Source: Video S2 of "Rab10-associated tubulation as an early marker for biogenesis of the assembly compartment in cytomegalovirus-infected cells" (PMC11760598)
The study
The authors infect mouse fibroblast lines with murine cytomegalovirus (MCMV) and study the small GTPase Rab10, a regulator of endosomal membrane traffic, during the early phase of infection, when the virus reorganises the cell's membranes.

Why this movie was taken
It is a second example of live imaging of wild-type Rab10 in infected cells. NIH 3T3 cells carry doxycycline-inducible EGFP-Rab10; after 24 h of induction they were infected with Δm138-MCMV (a virus lacking the m138 gene, MOI 10). Left: overlay of fluorescence and refractive index. Centre: EGFP-Rab10 epifluorescence (green). Right: label-free refractive index from holotomographic microscopy (grey). The printed clock (h:m, matching hours post-infection) runs from 06:00 to 16:00; 121 frames, so about 5 min per frame. Scale bar 10 µm.

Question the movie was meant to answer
Where is EGFP-Rab10 in an infected cell, and does its distribution, area or brightness change over the early phase of infection?

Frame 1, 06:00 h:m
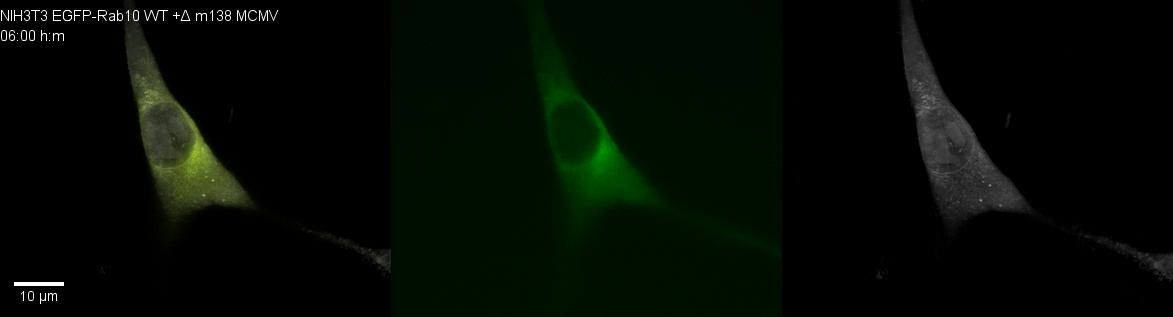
This spindle-shaped NIH 3T3 fibroblast is six hours into MCMV infection, and its EGFP-Rab10 is already concentrated on one side of the nucleus. Rab10 is a molecular switch: GTP-bound, it sits on membranes and recruits effectors that sort and tubulate recycling endosomes and drive Golgi-to-surface and recycling traffic; GDP-bound, it is extracted by GDI into the cytosol. In other work, cytomegaloviruses use their early phase to rebuild these membranes into a juxtanuclear pre-assembly compartment, before virion assembly. The movie asks whether Rab10 joins that reorganisation. Deleting m138 removes a viral Fc receptor, which mainly helps antibody staining elsewhere in such studies.

The nucleus excludes Rab10, while the brightest pool hugs its flank facing the broad, forked part of the cell, where the Golgi and recycling endosomes probably lie. A weaker haze fills the cytoplasm and processes, consistent with cytosolic Rab10 plus unresolved vesicles. Because epifluorescence sums through depth, some perinuclear brightness could reflect cell thickness, but its one-sidedness favours real membrane accumulation. Refractive index shows an intact nucleus and a few dense granules, probably lipid droplets, without matching Rab10 spots. One frame cannot tell whether infection built this pool or it was there beforehand.

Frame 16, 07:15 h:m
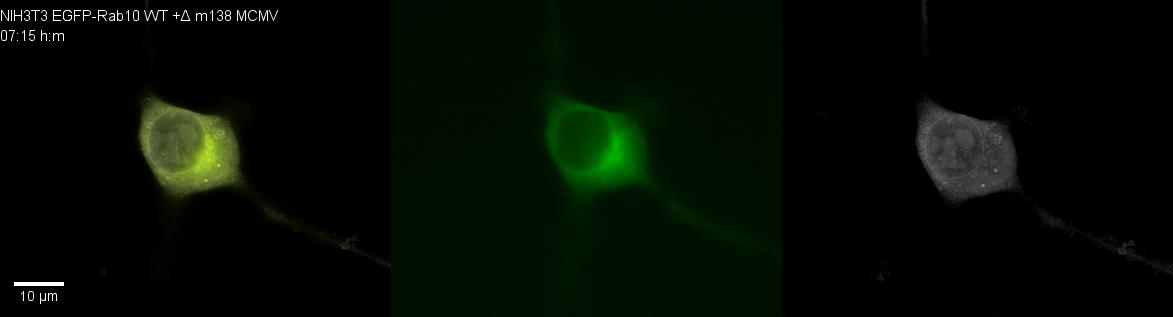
The fibroblast is pulling in its processes and rounding up, and its Rab10 gathers into a tighter, brighter pool beside the nucleus. Over 75 minutes the thick upper process thins to a thread and the forked base draws into the cell body. Both fork tips leave tethers behind: a distinct one to the lower right and a fainter, weakly Rab10-bearing one below. Actomyosin contraction with loss of adhesions would explain this. CMVs are known to round fibroblasts early, but ordinary migratory retraction could look the same. The oval nucleus becomes rounder as the cell relaxes its stretch, and its intact envelope argues against mitosis.

Rab10 condenses into a compact juxtanuclear focus by about 07:00, then spreads into a broader crescent by 07:15, so the pool is mobile. Probably recycling endosomes are being drawn along microtubules toward the centrosome. A thicker cell would also brighten epifluorescence, but general thickening alone would not so strongly favour one flank of the nucleus. Brightness therefore cannot yet be read as more Rab10 on membranes.

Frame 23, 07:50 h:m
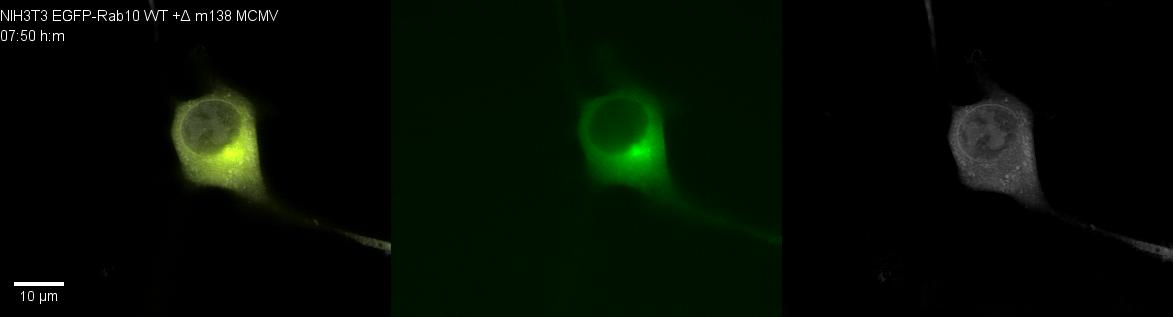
Rab10 membranes regather into one compact pool beside the nucleus, and this time the pool lasts. The crescent at 07:15 tightens over about 15 minutes into a bright focus against the nuclear edge, which is still there at 07:50. The rest of the cytoplasm shows no comparable brightening, and the cell body does not obviously shrink further. This favours local clustering of Rab10-bearing membranes over simple thickening, though local depth still contributes.

The cell body, with its nucleus, has meanwhile moved about 7 µm to the right. Faint Rab10-bearing ruffles spread from its upper-right corner through this interval, so protrusion there is probably drawing the body over while the opposite corners are pulled in. The lower-right process is the main one left, with thin tethers above and below. The focus shifts around the nucleus to face that process, so the centrosome and its microtubules have probably reoriented too, with dynein gathering recycling endosomes there.

The position and persistence fit an early pre-assembly compartment, but a polarised fibroblast can also gather recycling endosomes this way. Without a centrosome, Golgi or viral marker, the cause stays open. The refractive index shows no distinct body at the focus.

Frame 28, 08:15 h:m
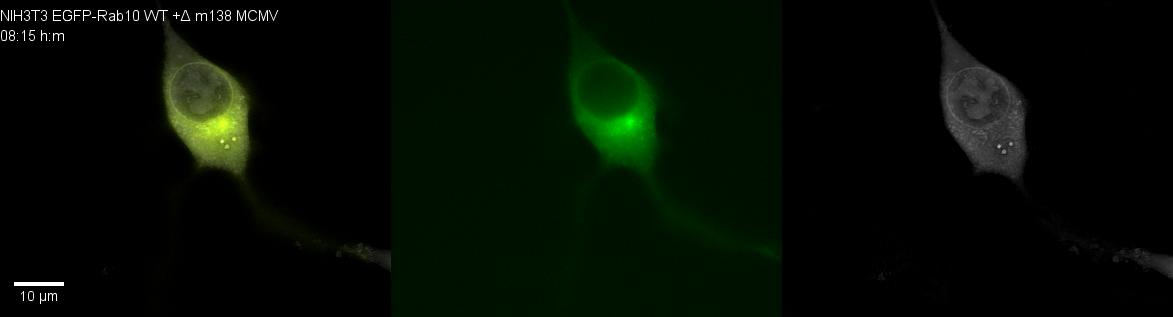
The fibroblast is moving toward its thin upper process, and its Rab10 pool travels with it as a stable unit. The nucleus advances about 8 µm in 25 minutes, at a fairly even pace within the usual range for fibroblast crawling. Cytoplasm widens into the upper process, mostly by 08:15, while the opposite, lower-right process bows and thins into a faint, beaded tether. Traction toward the upper attachment, with rear contraction, would explain this.

The Rab10 focus flickers between looser and tighter but stays against the nuclear flank facing the retracting side, with no clear net growth. The pool therefore sits behind the nucleus. This weakens the idea that it simply marks a leading side, although a rear-positioned centrosome could still hold it there.

Three dense granules, probably lipid droplets, are prominent again beyond the focus, as they were near 07:00; they probably drift in and out of the imaged plane. They have no matching Rab10 spots, so they appear to be separate from the pool.

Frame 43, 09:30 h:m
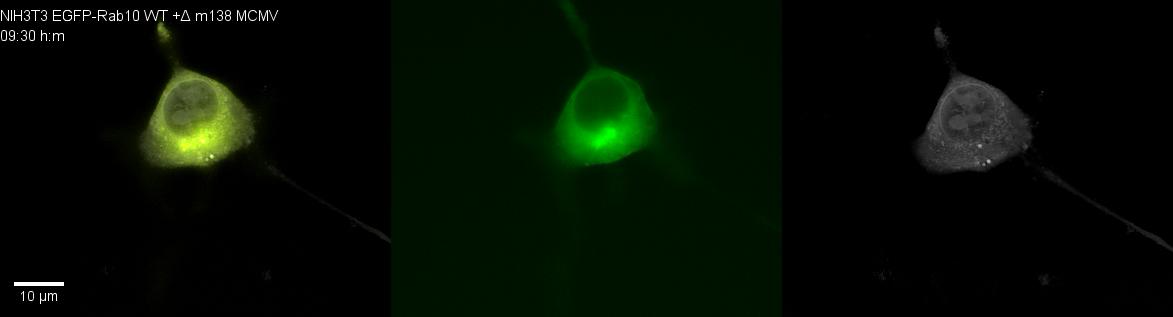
The fibroblast has stopped advancing and is drawing itself into a compact, triangular body, while its juxtanuclear Rab10 pool brightens and changes shape. The nucleus stays near its forward position until about 08:40, then slips back roughly 3 µm within ten minutes and largely holds there. The upper process thins, so traction there has probably weakened.

Over the same period, a granular, Rab10-bearing swelling in the lower-right process travels into the cell body, leaving a thin retraction fibre with little detectable Rab10. The arched base bulges by 09:05 and fills out by 09:20, as expected when contraction returns cytoplasm to the body.

Rab10 stretches into a band along the nuclear edge at 08:50, then forms a larger-looking, partly two-lobed patch by 09:20–09:25. Most of this is brightening: the area above half of the pool's own peak is about the same as at 08:15, near 65 µm², while Rab10 signal over the whole cell rises by about a fifth. The pool keeps its nuclear flank despite the reversal, suggesting stable anchoring, perhaps at the centrosome, but not proving that infection is responsible.

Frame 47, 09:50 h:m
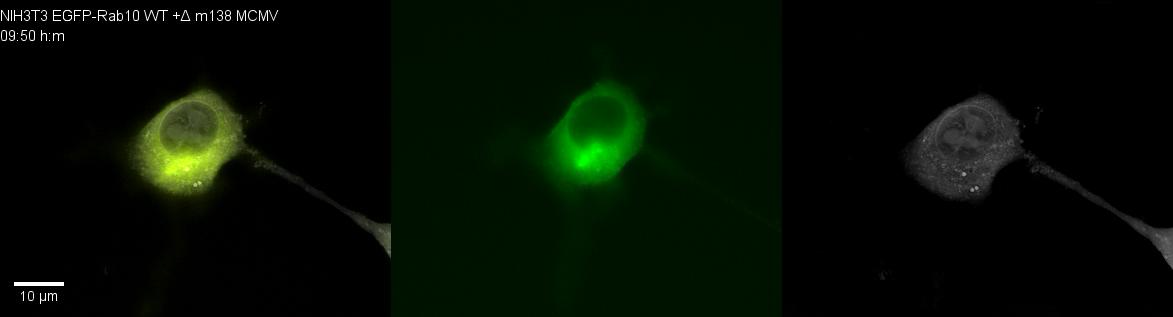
The fibroblast has let go at its upper end and pulled the whole process into the body. A Rab10-bearing knob slides down the shrinking process, leaving only a small peak by 09:40 and almost nothing by 09:45. Adhesion release followed by actomyosin contraction would explain this fast collapse. The nucleus and base move about 4 µm the opposite way, as expected once upward traction is lost.

The Rab10 pool keeps its nuclear flank throughout. Its two lobes merge and rearrange between frames, then it forms a broader, bright patch at 09:45–09:50, while most surrounding cytoplasm stays much dimmer. Rab10 membranes probably continue to gather there, though rounding adds depth.

The lower-right strand thickens and joins a broad, nearly Rab10-free body entering at the edge, probably a neighbouring cell. A very faint Rab10 line still runs along the strand from this cell, so the retraction fibre has apparently survived and may lie against the neighbour's process.

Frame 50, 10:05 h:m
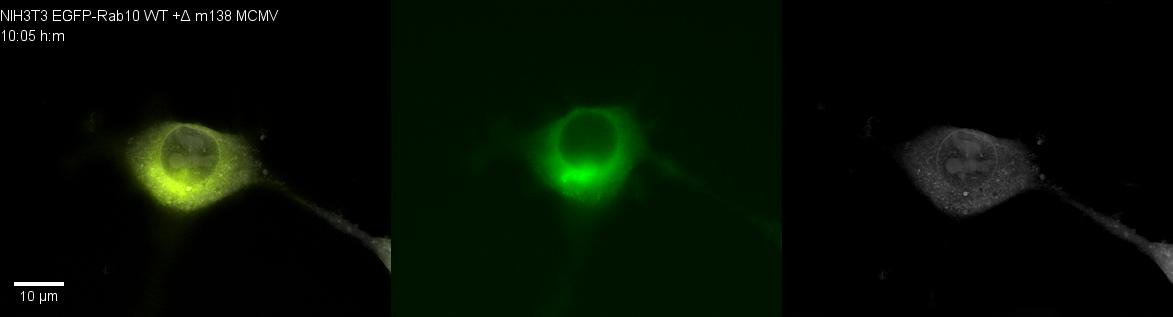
The fibroblast keeps sliding away from its released upper end and re-spreads sideways: its nucleus moves about 5 µm in 15 minutes, and the pear-shaped body becomes a lemon with pointed left and right corners. A faint, lobed Rab10-bearing protrusion reaches roughly 10 µm beyond the left corner, so new adhesion there probably helps draw the body out, together with tension from the older attachments. The faint Rab10-bearing tether below the base, present since the start, becomes clearer in the direction of travel; with little refractive-index contrast, it is probably very thin or outside the sampled plane.

The Rab10 pool travels with the nucleus on the same flank, but flattens from a patch into a band along the nuclear edge. The nucleus gains slightly on the base, so it may be pressing these membranes into a narrower space; the change shows rearrangement, not clear growth.

The Rab10 line along the lower-right strand brightens from 09:55, and cytoplasm draws out toward it by 10:05. At least part of that strand is therefore probably this cell's own process, perhaps lying along a neighbour's.

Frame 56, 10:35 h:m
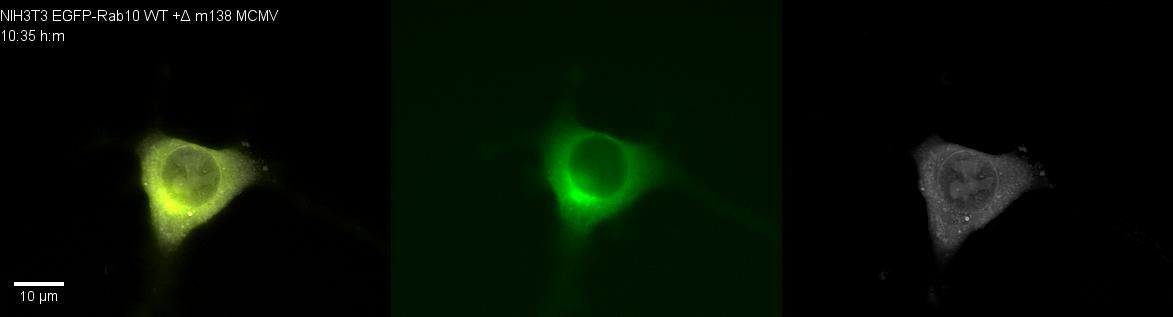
The fibroblast is re-anchoring as a three-cornered cell, and its Rab10 pool rearranges with it. Its nucleus slides about 3 µm in the first 10 minutes, toward the right and the base, then drifts back 2–3 µm, while cytoplasm draws into the lower process and makes it a tapered corner. That process is probably now bearing traction, with tension balanced among three corners. From about 10:25, a faint Rab10-bearing extension also rises from the upper-left corner, beside the older left protrusion, suggesting renewed outgrowth.

Rab10 first loosens into a dimmer crescent by 10:15, as the body spreads, so lost depth may contribute. It then regathers by 10:25–10:30 into a compact focus between nucleus and lower process, and broadens again by 10:35. Because the body changes little during regathering, local membrane clustering is likely, without clear net growth.

The dense strand leaves the refractive-index view, but a faint Rab10 line remains along its path. The strand has therefore probably slipped out of the imaged plane rather than broken.

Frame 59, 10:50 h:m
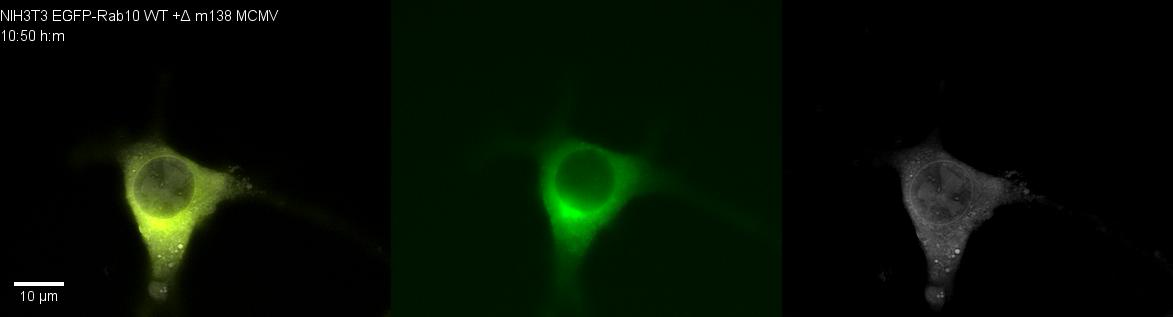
The fibroblast is investing more of its body in the lower process while its nucleus moves across toward the left side. Cytoplasm widens the process, and several dense granules, probably lipid droplets, move about 5–6 µm from the nuclear edge into it. A rounded, Rab10-poor swelling becomes clear at its end without advancing, so this is filling rather than proven outgrowth. The nucleus moves about 5–6 µm, fastest in the last five minutes, as the upper-left corner extends and the right corner draws into a narrow neck. Unequal tension among the three anchors would explain this.

The Rab10 pool stays compact against the nucleus until 10:45, then becomes a broader cup on its underside, still facing the lower process. The granules leave, but the pool does not, which suggests that Rab10 membranes are held in place, probably by the centrosome. No net growth is clear.

A beaded strand reappears in refractive index along the Rab10 line from the right corner, so this attachment has persisted throughout.

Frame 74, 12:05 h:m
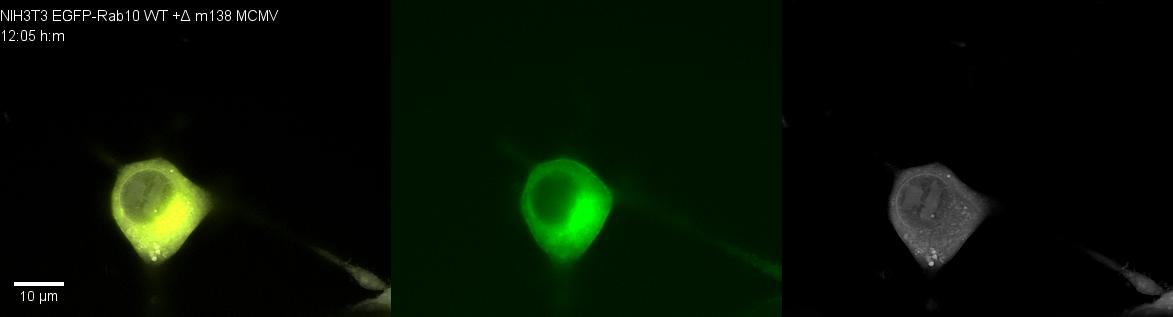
The fibroblast has let go of its lower corner and rounded up, and its Rab10 pool has grown into the cell's dominant cytoplasmic domain. The lower process narrows by 11:00 and is mostly drawn in by 11:15, bringing granules back toward the base. The right corner then tapers into a taut strand, as if this attachment now carries most of the tension.

Rab10 thickens from a narrow cup into a broad patch, enlarging mainly between 11:15 and 11:45, when its bright area rises from about 80 to 115 µm² while the whole-cell signal rises only about a tenth. The patch swings from beneath the nucleus to its lower-right flank and persists through 12:05. Rounding adds depth, but this mismatch and the much dimmer surrounding cytoplasm make it the clearest sign so far of pool expansion.

The pool's nuclear border flattens, even indents at 11:15, while most coarse granules lie outside the patch. Crowded membranes may be pressing on the nucleus, as cytomegalovirus assembly compartments do in other work. The refractive index shows no matching notch, however, so Rab10 membranes lying over or under the nucleus could explain the border equally well.

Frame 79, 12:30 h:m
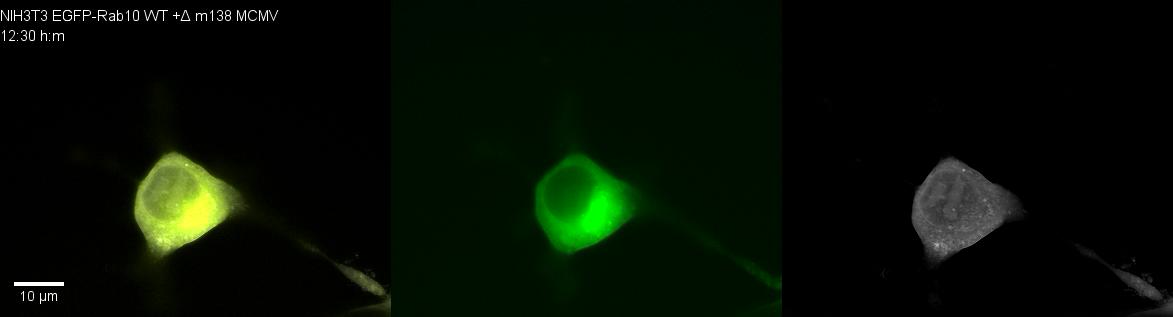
The fibroblast is shifting its weight onto its right-hand attachment, while its enlarged Rab10 pool holds steady. The nucleus and body barely move until 12:15, then slide roughly 4–5 µm toward the taut strand. A small dense spike at the upper left disappears first and the faint Rab10-bearing lobe beyond it weakens, so loss of grip there probably lets tension in the strand pull the cell over. By 12:30 the rounded base sharpens again into a small corner and a faint Rab10 streak rises from the apex, suggesting tentative re-anchoring.

The Rab10 patch stays on the nucleus's lower-right flank and travels with it. It varies between broader and tighter without further clear growth, its bright area holding near 115 µm². The pool's nuclear border remains flattened while the body changes shape, which favours a stable membrane domain, though whether it crowds the nucleus or overlaps it cannot be told. The patch now faces the pulling side, however, so centrosome polarity could still explain its position, and infection as its cause remains unproven.

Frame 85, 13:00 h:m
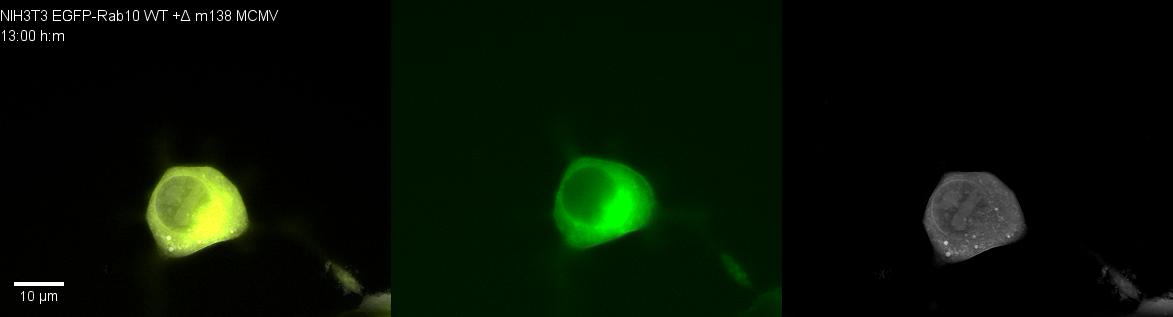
The fibroblast rounds up as its right-hand tether goes slack, while its enlarged Rab10 pool stays in place. Cytoplasm fills the tapered right corner until it is blunt by 12:50–12:55. The faint Rab10-bearing strand bends instead of running straight, but still links the cell to a Rab10-rich remnant beside the neighbour. The nucleus shifts only about 3 µm with no sharp recoil away from the strand, so tension probably fell gradually without the attachment breaking. A small upper-left spike appears at 12:35–12:40, and a thin process at the apex at 12:45–12:50, but neither lasts and the base also blunts, so re-anchoring does not take hold.

The Rab10 patch remains broad on the nucleus's lower-right flank and grows only slightly. Its persistence as the pulling corner disappears weakens the idea that traction toward that side holds it there. A stable, centrosome-anchored membrane domain is more likely, though infection is still not shown as its cause. Dense granules, probably lipid droplets, become prominent near the base, outside the patch.

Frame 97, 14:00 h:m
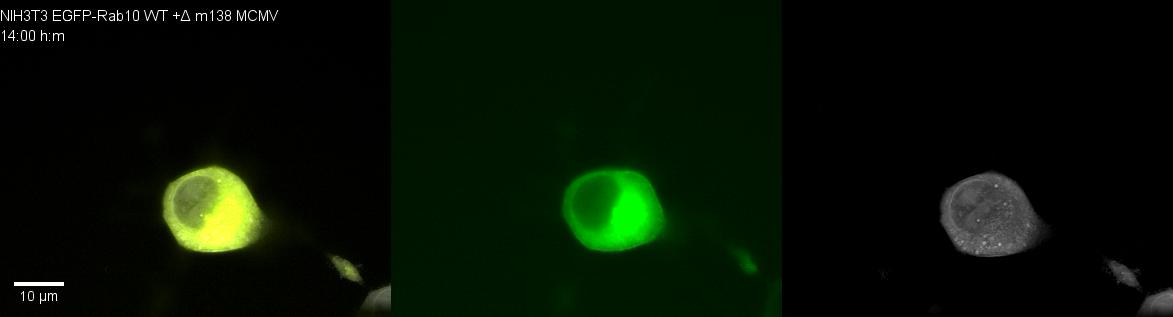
The fibroblast rounds up further while its Rab10 pool expands again. The pool widens mainly by 13:10 and by 13:30 fills most of the cytoplasm on the nucleus's lower-right side, staying large through 14:00. The cell's outline does not grow, and the cytoplasm on the opposite side stays dimmer. Rab10 membranes are therefore probably still accumulating, although added depth could contribute and clipping of the brightest signal now widens the pool's apparent area.

The pool's nuclear border goes from flattened to slightly concave by 14:00, yet the refractive-index profile of the nucleus shows no matching notch and part of it lies beneath Rab10 signal. Rab10 membranes therefore probably overlap the nucleus from above or below, which weakens this border as evidence that a juxtanuclear domain is pressing on it. Small dense granules stay mostly around the pool's margin.

The slack strand still curves from the cell until about 13:25, then straightens toward the remnant beside the neighbour. The right corner sharpens from 13:30 as the body drifts about 3–4 µm that way, so the surviving attachment is probably taking up tension again.

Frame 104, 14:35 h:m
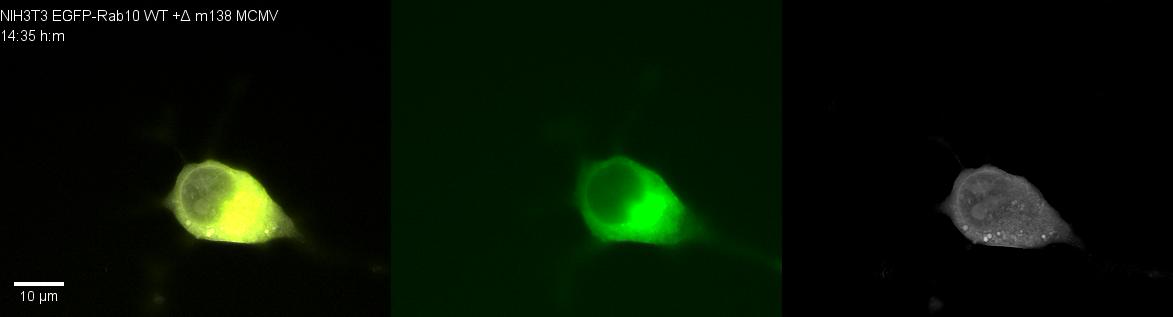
The fibroblast is re-spreading under tension, and its Rab10 pool tightens as the rounded body stretches. Cytoplasm flows into the right corner, making a tapered process by 14:20 that a Rab10 strand joins to the remnant beside the neighbour. That attachment probably now carries traction. Faint Rab10 processes also rise from the apex and upper-left side from about 14:20, and a left corner with a fine fibre is distinct by 14:35, so the cell is probably anchoring on opposite sides. The straight, taut base fits actomyosin tension between anchors.

The pool stays on the nucleus's lower-right flank but becomes a more compact, still bright patch, its bright area falling by about a tenth by 14:30. Whole-cell Rab10 signal falls only about 2%, so stretching mostly spreads or thins the same protein rather than removing it. The pool's concave nuclear border at 14:00 also straightens within a few frames while the nucleus keeps a rounded refractive-index profile. A border that changes without the nucleus favours Rab10 membranes shifting over or under it. Granules line the base, outside the pool.

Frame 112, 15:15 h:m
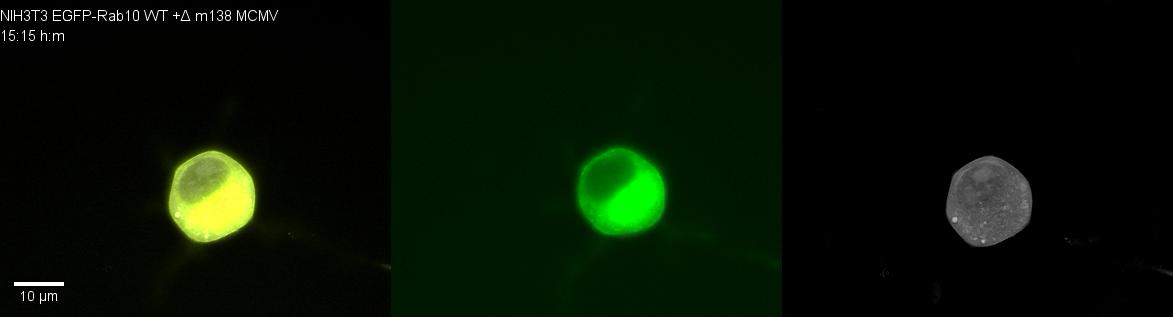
The fibroblast abandons its brief re-spreading and rounds into a near-sphere about 17 µm across, while its Rab10 pool widens to fill the cytoplasm on the nucleus's lower-right side. The left corner is drawn in first, by 14:50. The right process shortens to a blunt corner, re-forms a small point at 15:00, and is gone by 15:10. Thin Rab10-bearing fibres remain, so the cell probably keeps weak tethers while cortical contraction overcomes adhesion. The nucleus still excludes Rab10 and no blebs appear, which argues against mitosis or overt apoptosis.

The pool broadens as the processes retract, just as it did in the earlier rounding episodes, so part of its apparent growth is added depth and cytoplasm returning to the body, and part is clipping of the brightest signal. Yet the opposite rim stays much dimmer, so asymmetric membrane clustering persists. The pool's nuclear border is nearly straight again by 15:10. The nuclear edge beneath it has become too indistinct in refractive index to tell crowding of the nucleus from Rab10 membranes overlapping it.

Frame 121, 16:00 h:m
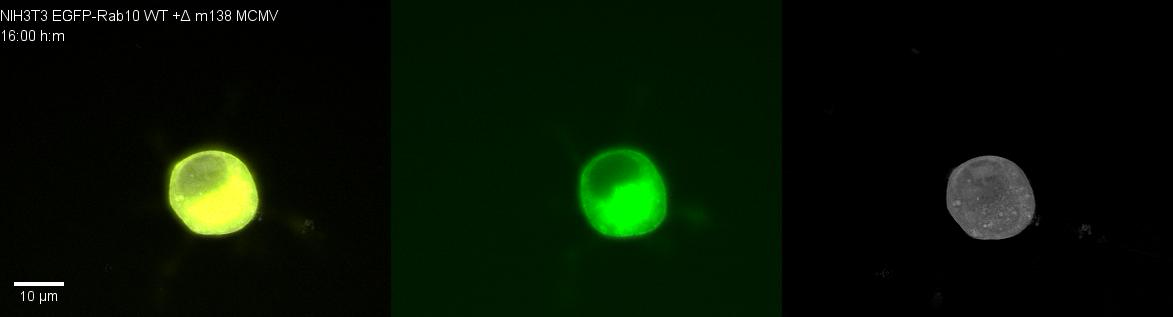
The fibroblast stays rounded while its long lower-right tether collapses toward it, and its Rab10 pool holds without clear growth. The tether is still faintly visible at 15:40. Within ten minutes, granular material along it comes close to the cell as a beaded, Rab10-bearing string, leaving only scattered fragments by 16:00. Loss of the distant attachment, then recoil and beading of a thin membrane tube, would explain this. The inward movement shows that this tether belonged to the cell. The body barely shifts, so the tether was carrying little load.

The pool still fills most of the cytoplasm on the nucleus's lower-right side. From 15:50 its nuclear border becomes uneven, with a lobe toward or over the nucleus, so its membranes still rearrange. With cell shape nearly constant, the bright area changes by less than a tenth, which suggests a plateau, although clipping hides further brightening inside it. Over ten hours, Rab10 has stayed juxtanuclear and come to occupy a larger area, as expected of an early assembly compartment. Rounding contributes, and so does a rise of at least twofold in total EGFP-Rab10 signal, so this movie alone cannot assign the change to infection.

